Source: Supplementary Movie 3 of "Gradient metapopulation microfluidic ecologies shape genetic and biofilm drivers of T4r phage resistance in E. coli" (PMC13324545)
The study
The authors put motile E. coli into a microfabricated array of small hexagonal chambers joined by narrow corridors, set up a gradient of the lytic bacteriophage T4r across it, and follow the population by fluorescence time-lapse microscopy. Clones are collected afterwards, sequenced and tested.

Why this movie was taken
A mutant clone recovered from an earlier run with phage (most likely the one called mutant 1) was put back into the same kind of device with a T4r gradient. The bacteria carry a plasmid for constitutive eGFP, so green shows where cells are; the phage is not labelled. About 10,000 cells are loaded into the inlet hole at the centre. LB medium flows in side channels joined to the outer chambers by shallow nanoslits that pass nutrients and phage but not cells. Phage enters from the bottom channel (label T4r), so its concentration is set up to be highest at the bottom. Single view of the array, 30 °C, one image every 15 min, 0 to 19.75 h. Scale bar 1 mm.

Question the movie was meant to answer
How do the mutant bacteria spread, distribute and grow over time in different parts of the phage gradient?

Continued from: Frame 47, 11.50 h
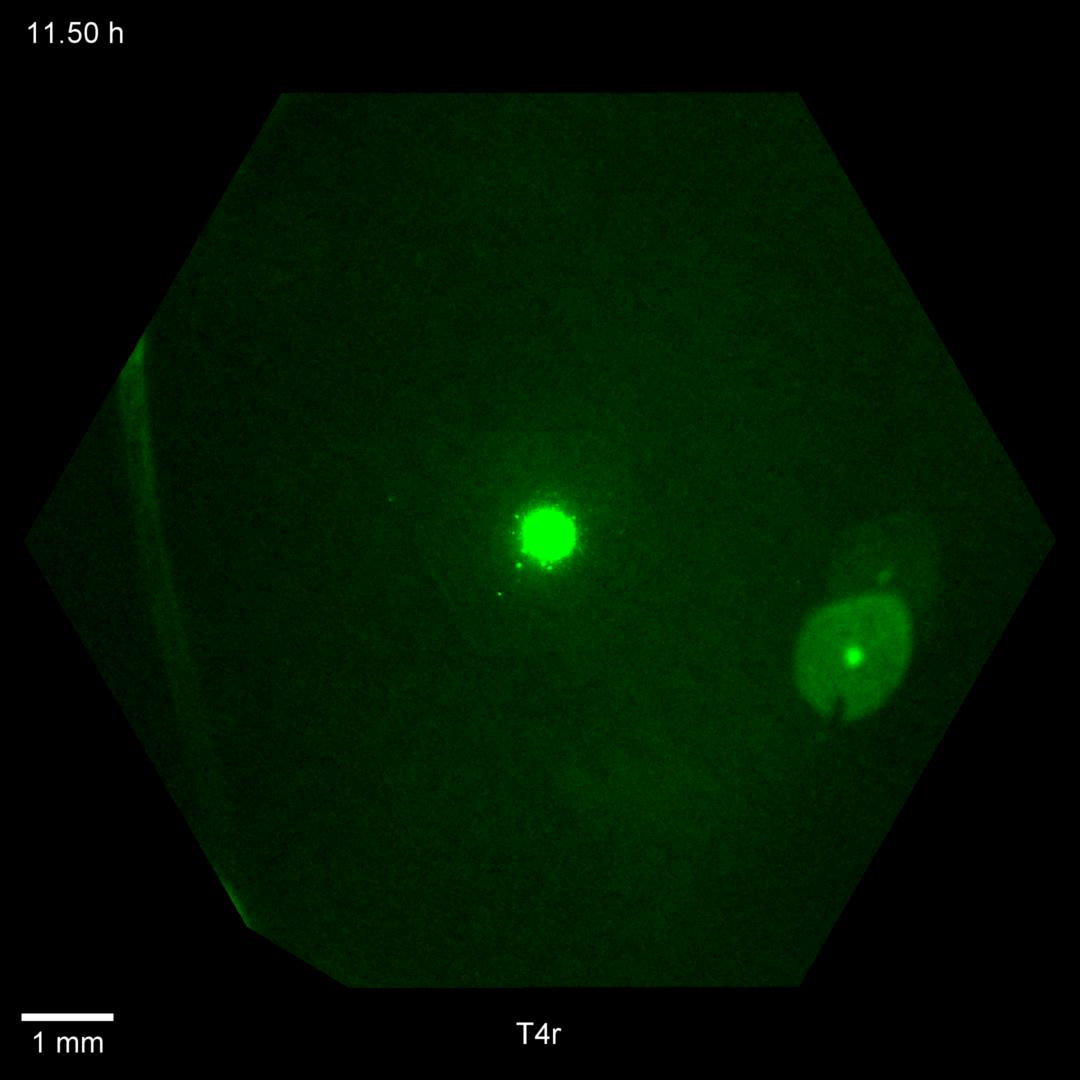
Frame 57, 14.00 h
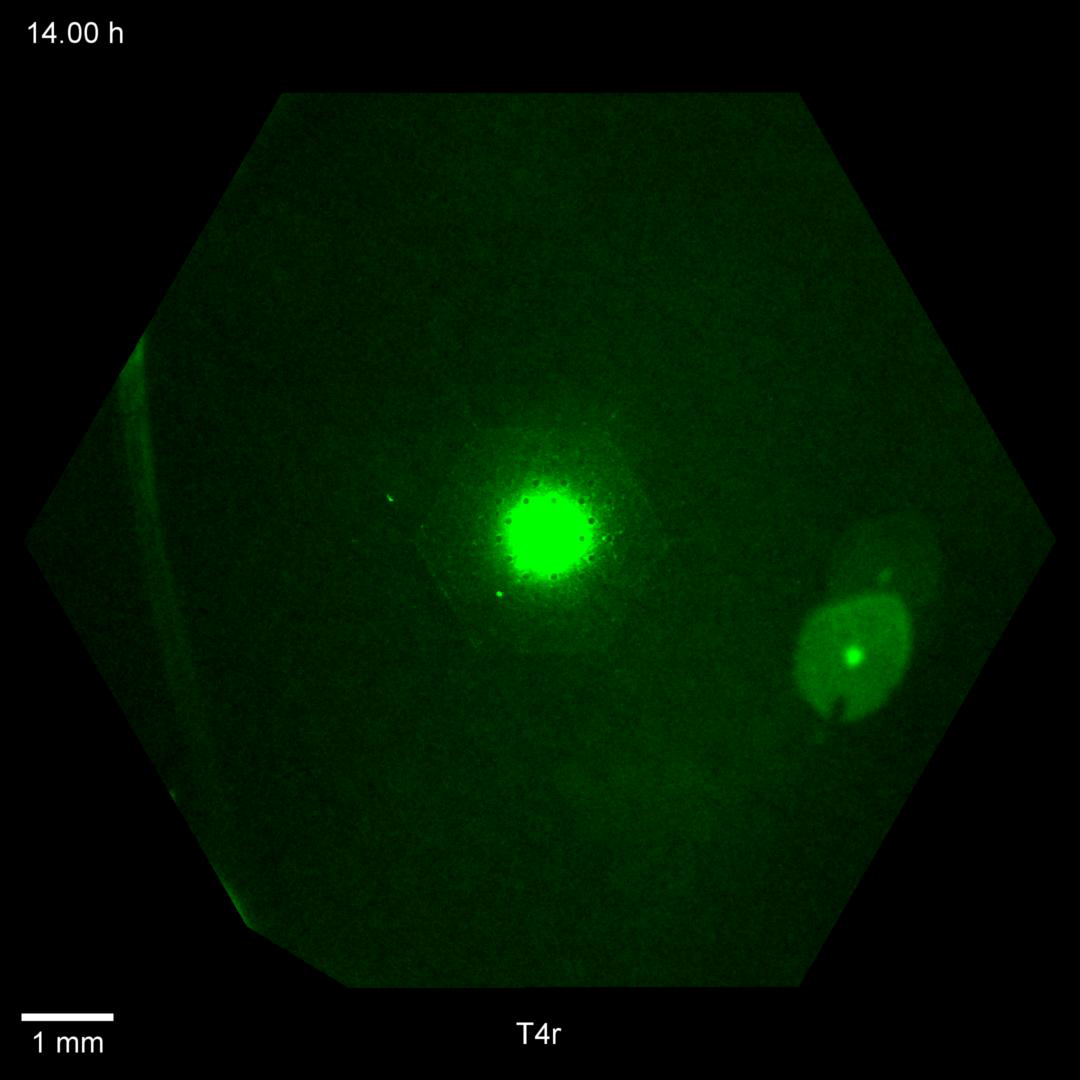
The mutant population is now spilling out of the inlet into the surrounding shallow space, so scattered light alone no longer explains the halo. The saturated eGFP disc widens from about 0.6 to 1 mm, slowly at first and fastest after about 13 h. Dark dots, probably support pillars, stand out at its margin as fluorescence fills in around them. A faint hexagonal outline farther out may mark the central chamber wall, lit by cells or by scatter.

The margin advances only about 0.1 mm per hour, far slower than the chemotactic bands of motile *E. coli* in open channels in other work, about 14 to 41 mm per hour [PMC5988668]. This looks more like growth-driven spreading, perhaps by attached or poorly motile cells. Dispersed swimmers may nevertheless be present: at 13.75 to 14.00 h a barely detectable brightening in the pattern of the chambers begins in the phage-side half.

The distant speck has persisted and brightened several-fold, so it is probably a microcolony founded by rare emigrants. The central spread remains roughly even toward and away from T4r, and the effect of phage here is still unproven.

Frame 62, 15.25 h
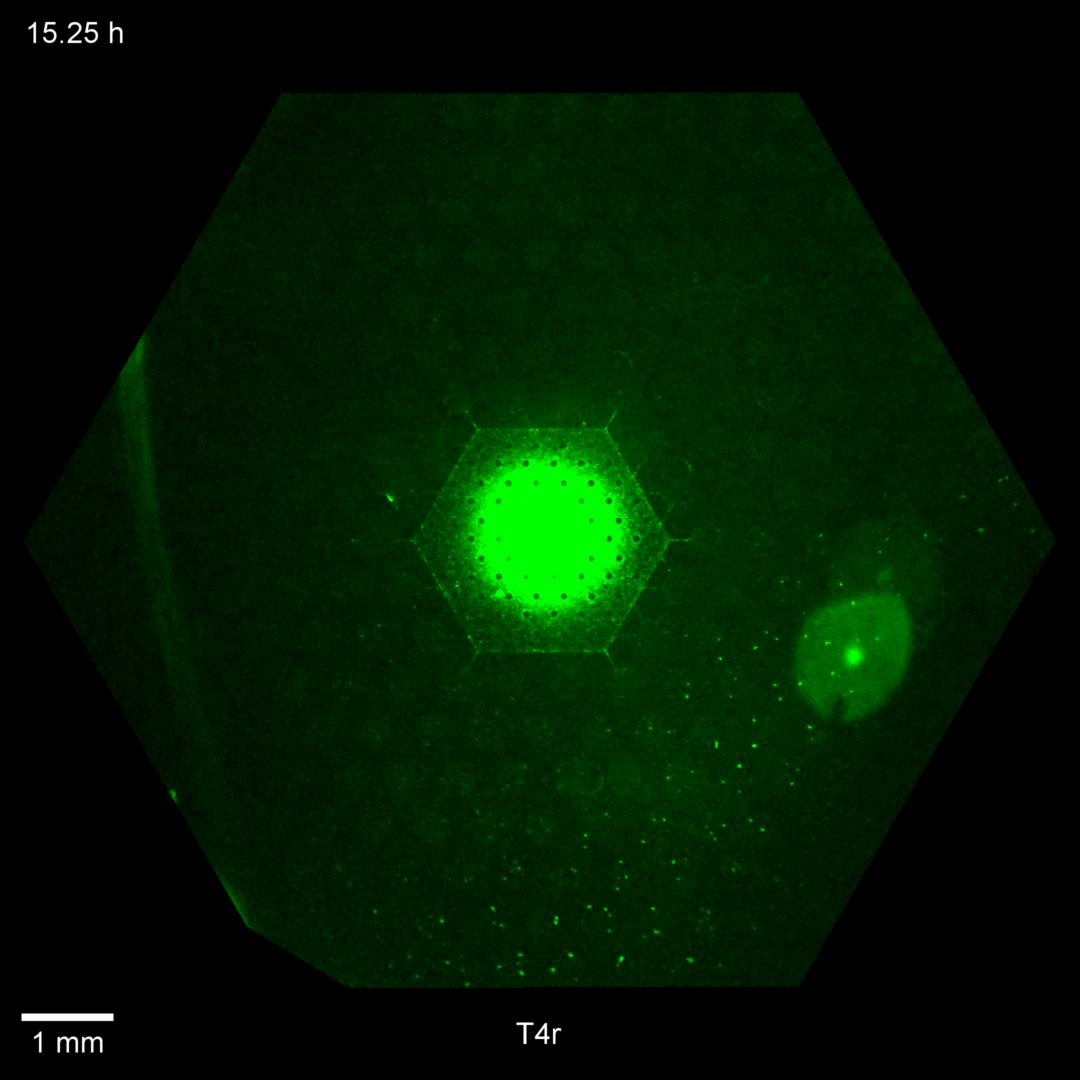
Dispersed mutant cells now reveal themselves far from the inlet, most strongly toward the T4r source. A faint eGFP lattice matching the chambers builds in the phage-side half through 14.50 h and follows on the far side by about 15 h. Bright specks then appear beside the phage edge and along the flank next to it at 15.00 h, and multiply within 15 min while spreading inward. Their near-simultaneous appearance over several millimetres cannot come from the slowly advancing central margin. Early swimmers therefore probably colonised the whole array below detection.

The specks are probably microcolonies or aggregates. Their zone lies where the calculated companion profile puts phage highest, since that profile is high along the flanks of the phage side as well as at its edge. Phage-related clumping is therefore possible, but better feeding or denser seeding could also explain the bias: the other flank, equally high in the calculation, shows far fewer. Persistence beside the source would suggest resistance, but the phage is unlabelled.

The central population also spreads faster: its disc widens from 1 to about 1.65 mm, the margin advancing roughly 0.25 mm per hour. Cells probably line the central chamber walls and are entering its six corner corridors, though scattered light may contribute.

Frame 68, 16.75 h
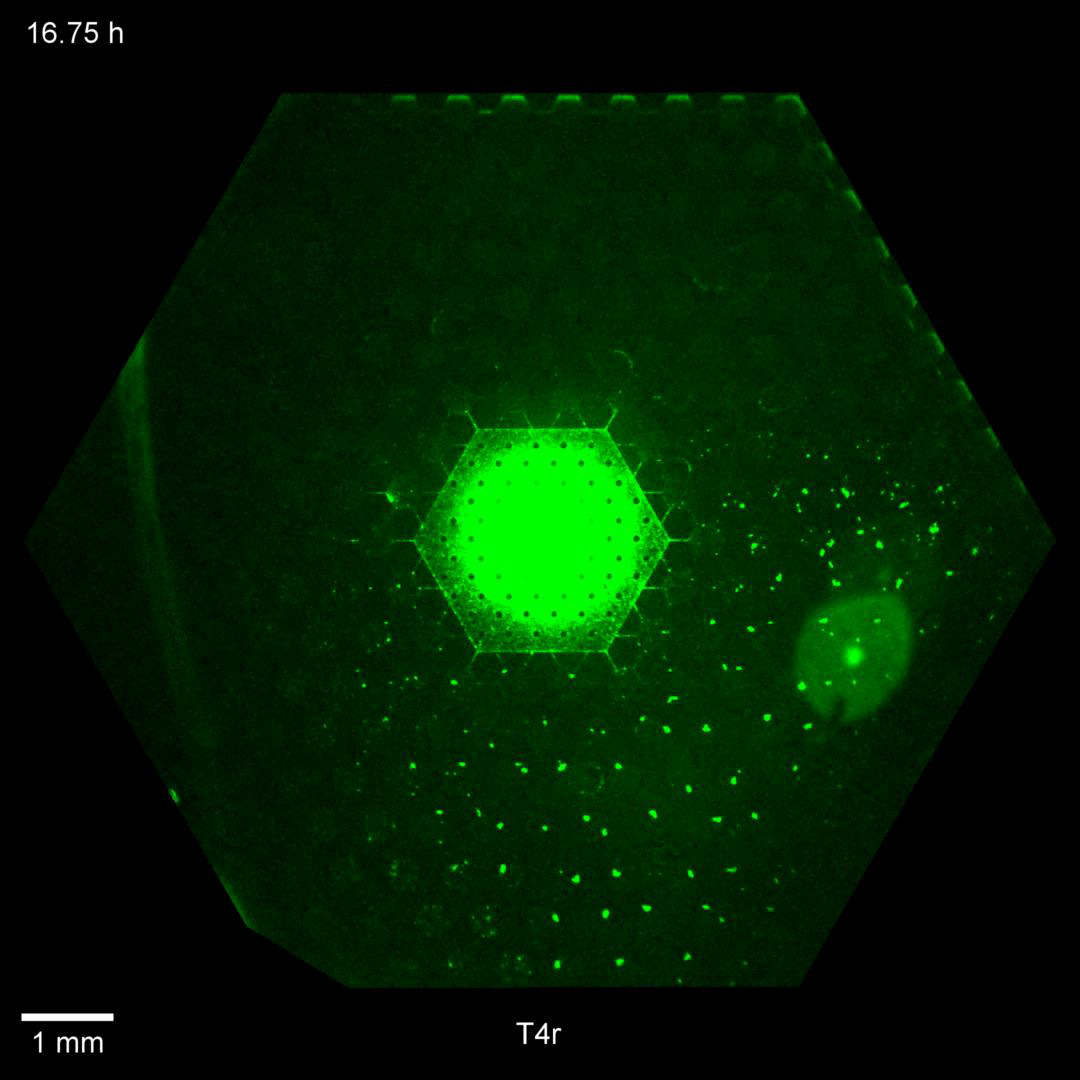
The dispersed mutant cells on the phage side are gathering into compact clumps. Many faint eGFP specks near the phage edge merge into fewer, brighter clumps about 0.6 mm apart, roughly one per chamber, while the even glow between them fades. Clumps that grow at the expense of free cells within 15 to 30 min are aggregates rather than microcolonies. In other work *E. coli* swims up gradients of the autoinducer AI-2 that it secretes, and the gathered cells are held together reversibly by the adhesin Ag43 [PMC5056481]; something similar may act here. A surface change that blocks T4, or debris released by phage, could also favour sticking.

Clumping begins near the phage edge and reaches the chambers beside the inlet later. Near the phage edge the first clumps are already loosening at 16.75 h. The far half shows almost none; from about 16 h its outermost chambers brighten along the far and one adjoining edge while the chambers inside stop brightening or dim slightly, so swimmers are probably collecting where LB enters, as well as growing there. The populations thus organise differently across the device, though only a phage-free control could assign this to T4r. No mass lysis is evident.

The central disc widens to about 2.1 mm, with cells lining more surrounding corridors.

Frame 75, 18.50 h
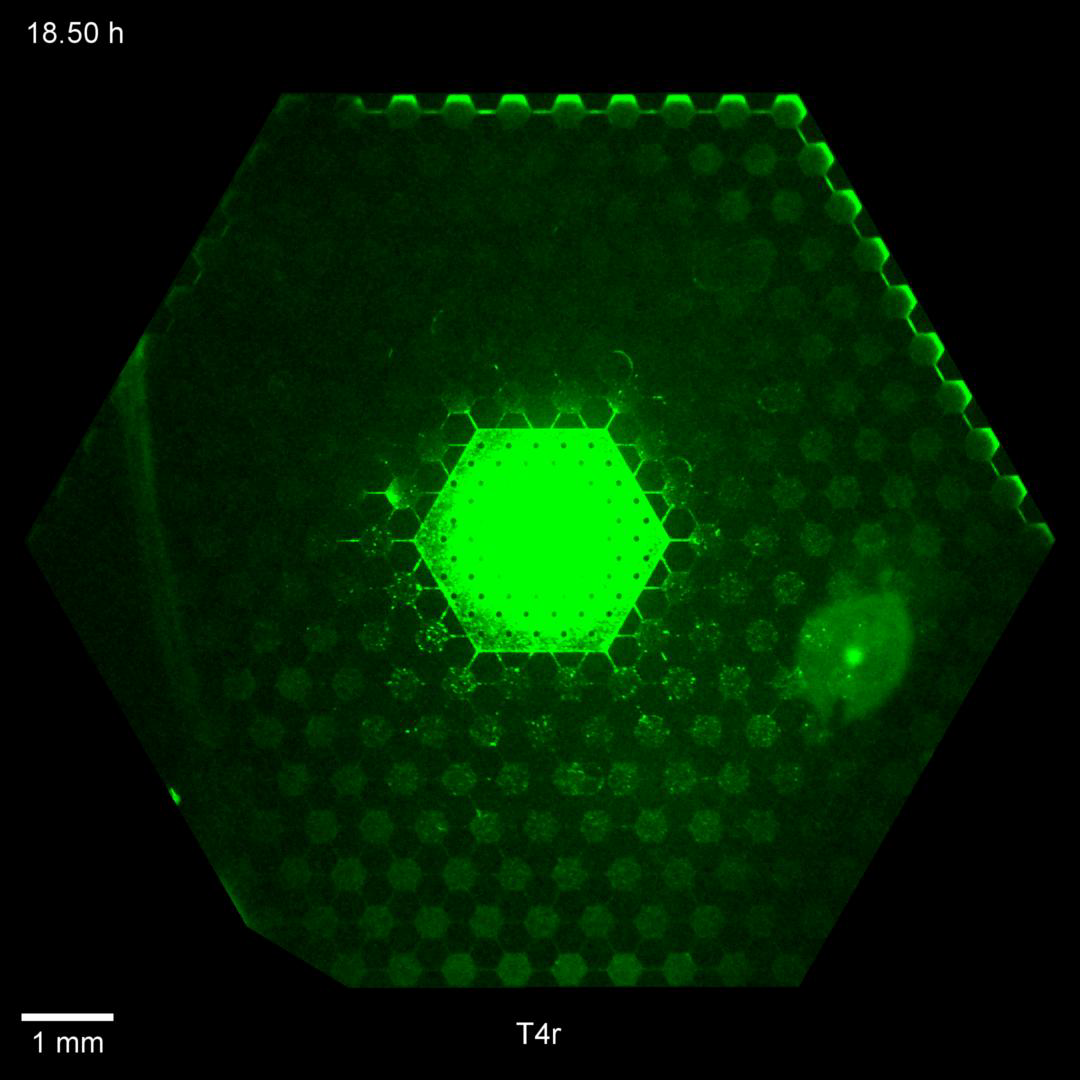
The mutant cells on the phage side are leaving their aggregates and spreading through the chambers again. Beside the phage edge and on one flank the compact clumps come apart by about 17.00 h, some 2 h after they formed, breaking into clusters of small specks and then an even eGFP glow, each chamber taking roughly 30 to 60 min. The change moves inward, so chambers around the centre are still speckled. In other work *E. coli* aggregates built by chemotaxis to AI-2 also disperse after about 2 h, because the signal builds up everywhere and masks its own gradient, while the weak Ag43 adhesion lets cells go [PMC5056481]. That fits well here but is not tested; depleted nutrients or oxygen could act instead. Total signal on this side doubles during the interval, which argues against wholesale killing.

Cells along the far and one adjoining edge multiply strongly, packed against the LB slits, while chambers beside T4r stay much dimmer. Yet eGFP at the phage edge rises at a similar relative rate, doubling in about 1 h like the far edge. The difference is therefore mainly in cell number, set by seeding, clumping or earlier losses, rather than in present growth. Another edge distant from T4r is also dim.

The central population nearly fills its chamber and enters the surrounding ring.

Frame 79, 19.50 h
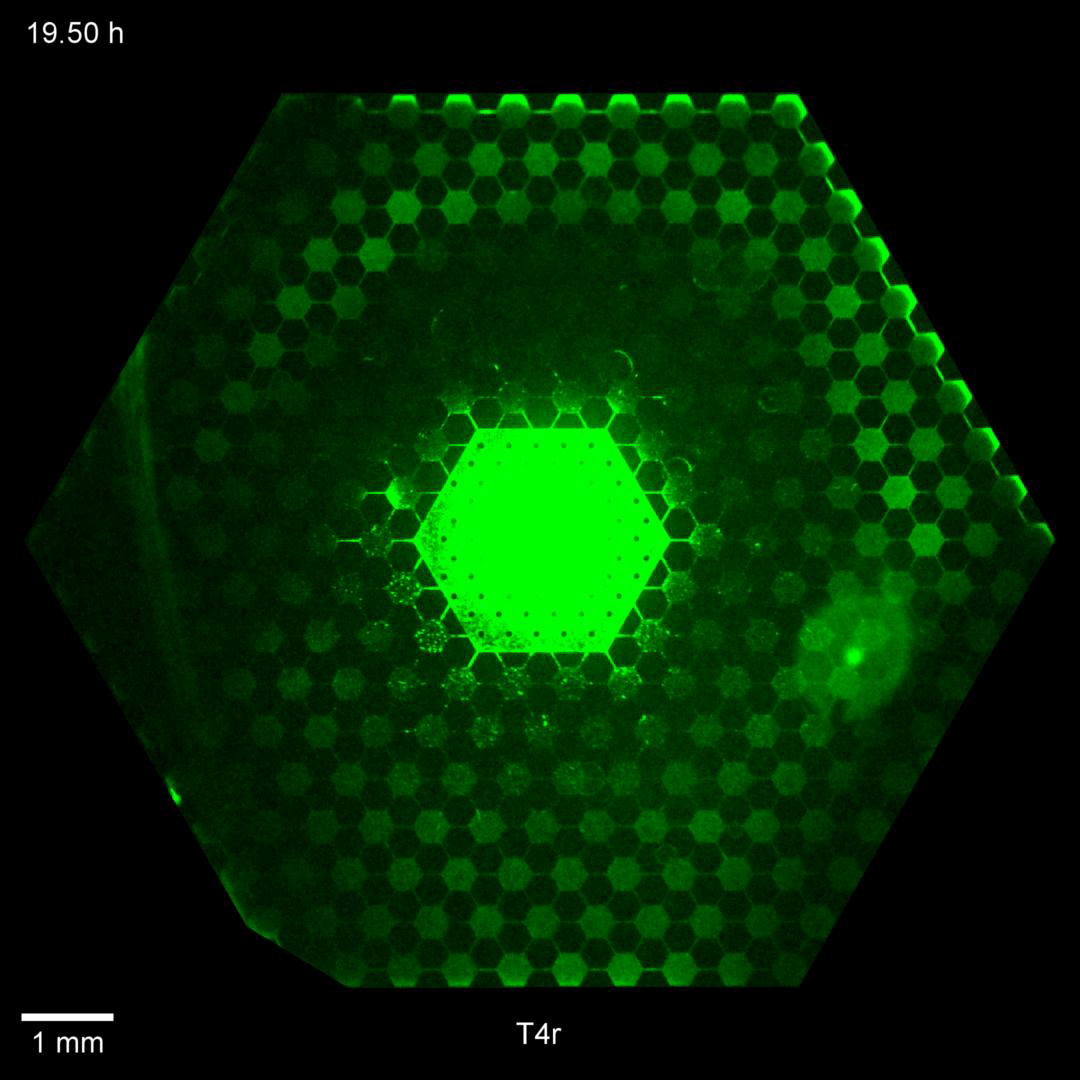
The mutant cells packed at the far-side LB edges are launching a collective band inward, probably by chemotaxis. Chambers inside these edges stay faint until about 19.00 h. The first row then brightens at 19.25 h and the second at 19.50 h, so the front moves about one chamber row, 0.5 mm, in 15 min, or 2 mm per hour. At the same time the edge populations lose about a tenth of their eGFP after 3 h of steady rise. Division cannot do this; cells are leaving the slits and joining the band, which the swimmers probably drive by consuming an attractant or oxygen and following the gradient they make.

The band curves along all three far-side edges and ends abruptly about 1.3 mm from them. Beside the dim edge it is weaker and lies inside faint outer chambers, so that region was not empty.

On the phage side, cells also collect abruptly against the LB slits, at 18.75 h: the evenly filled edge chambers become bright only along the slits, too fast for growth. From 19.25 h they fill out again and the rows behind brighten. This resembles the far edge, later and weaker. Cells thus stay numerous and motile beside T4r, which fits resistance, though phage exposure is unmeasured. The central population keeps filling its chamber and the surrounding ring.

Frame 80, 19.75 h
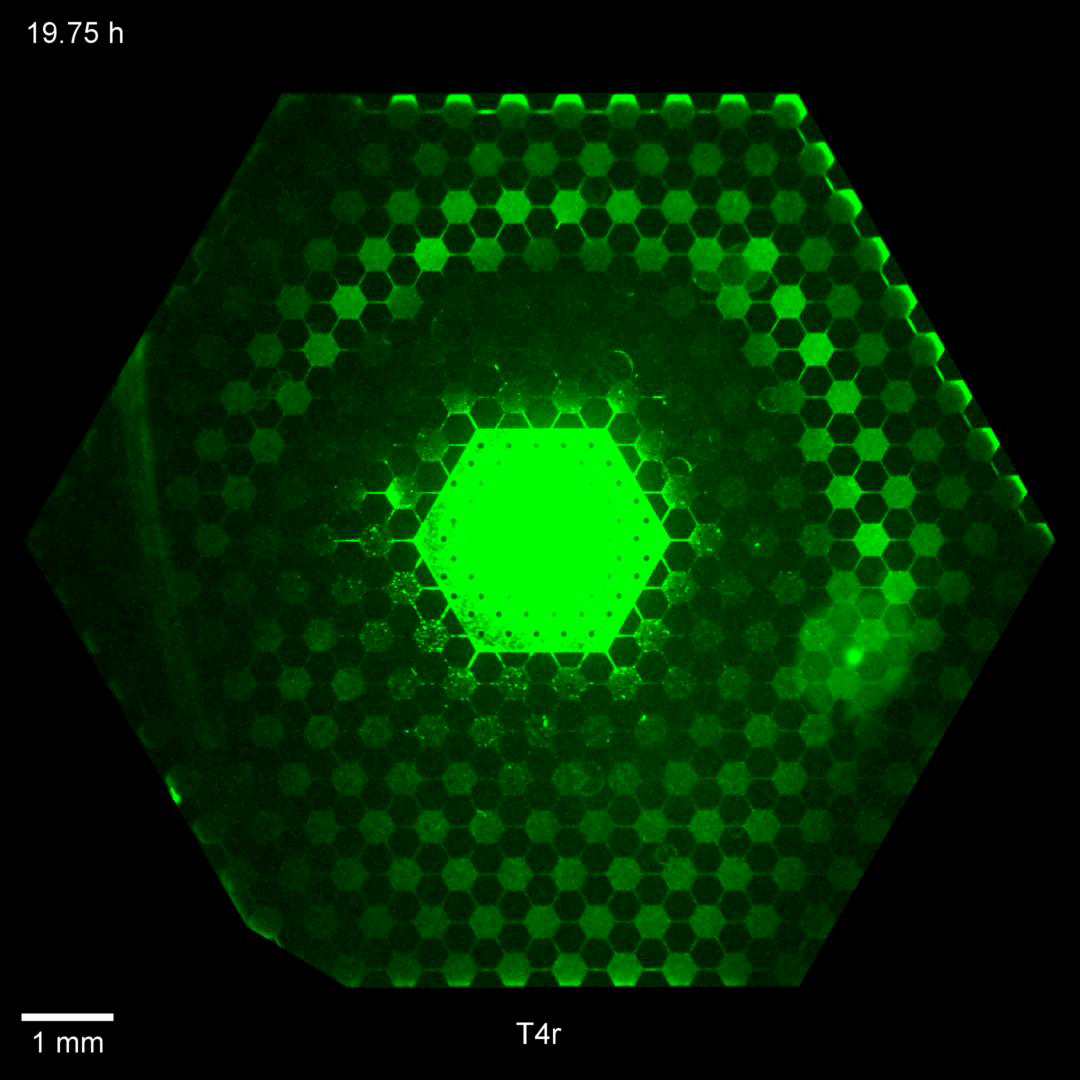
The mutant cells in the far half keep migrating inward as a chemotactic band. Around most of its arc the band advances another chamber row, about 0.5 mm in 15 min, the same 2 mm per hour as in the previous steps. Its brightest chambers now lie farther in and outshine the earlier peak, those behind dim, and the populations at the LB slits shrink by nearly a tenth more. That transfer of eGFP means cells are moving, so growth or eGFP maturation cannot be the main cause. The swimmers probably consume an attractant and chase the gradient they make into less-depleted medium. The band is slower than *E. coli* bands in open channels in other work (about 14 to 41 mm per hour) [PMC5988668], perhaps because narrow corridors hold it back.

The phage side shows only a weak counterpart: the two rows inside its edge, mainly toward one flank, brighten by about a quarter to a third in 15 min, without clear dimming behind them. Cells already spread through those chambers may have flattened the attractant gradient; a T4r effect remains possible. The central population barely changes.

The movie ends with cells persisting beside the T4r source and no mass clearing, which fits resistance but cannot prove it without measured phage exposure.

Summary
Motile mutant *E. coli* seed the array early, multiply unseen, then reorganise as they change their surroundings. The inoculum thins within about 1 h, probably as swimmers leave; retained cells recover slowly from about 3 h and refill the inlet by about 8.25 h. They spill into the central chamber by 14 h and nearly fill it by 18.5 h, mostly by slow, growth-like spreading. Dispersed cells rise above detection from about 14 h, first toward T4r. From 15 h they gather there into roughly one clump per chamber, then disperse from about 17 h, starting near the phage edge, into an even population. From about 16 h, cells build up at the LB slits along the far and one adjoining edge. At about 19.25 h these edge populations launch a band that moves inward one chamber row per 15 min (about 2 mm per hour) to the end. The dimming of the edges and of the chambers behind shows collective migration, probably chemotactic, along a gradient the cells make. Cells at the phage edge pack their slits only at 18.75 h and send a much weaker pulse inward.

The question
The movie answers the question partly. The mutant occupies both sides of the intended gradient, including chambers beside T4r, and shows no mass clearing. The sides differ in organisation: phage-side cells appear first, clump, then spread evenly (15.00 to 18.50 h), whereas far-side cells pack the LB slits from 16 h and form the strong band. They differ less in growth: from 16.75 to 18.5 h, eGFP at the phage edge and at the far edge doubles in about 1 h alike, though the phage edge stays about a third as bright. In the companion run, presumably with the starting strain, edge chambers beside T4r are still at background at 19.75 h, and cells grow mainly away from phage; its inoculum looks smaller, so this control is loose. Persistence fits resistance, yet T4r is unlabelled and its dose in this run unmeasured. Without a phage-free control, the asymmetry cannot be assigned to phage; uneven feeding or seeding could contribute.

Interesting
1. Phage-side cells clump, then disperse after about 2 h. *E. coli* aggregates made by chemotaxis to AI-2 and held by Ag43 do the same when AI-2 builds up and masks its gradient [PMC5056481]; phage-related clumping is possible. The clumps lie mostly where phage is calculated to be high. I am confident of the reversal, not its cause. Test it without phage, with *lsrB*, *luxS*, *tsr* or Ag43 deletions, and by tracking single cells.

2. A strong band forms only in the far half, launched from the LB edges. Phage-side cells already spread through the chambers may have flattened the attractant gradient, or T4r may alter their behaviour. I am confident of migration over three successive intervals, but not of the attractant. Test it with longer, faster imaging, oxygen or amino-acid sensors, swapped phage inlets and a non-chemotactic strain.

3. The central population expands slowly (about 0.1 to 0.25 mm per hour) while dispersed cells form a fast band. Retained cells may be sessile or poorly motile, or carry further mutations. I am moderately sure of two behaviours; saturation and scatter blur the central margin. Test it by sampling both for sequencing, swimming assays and flagellar reporters.

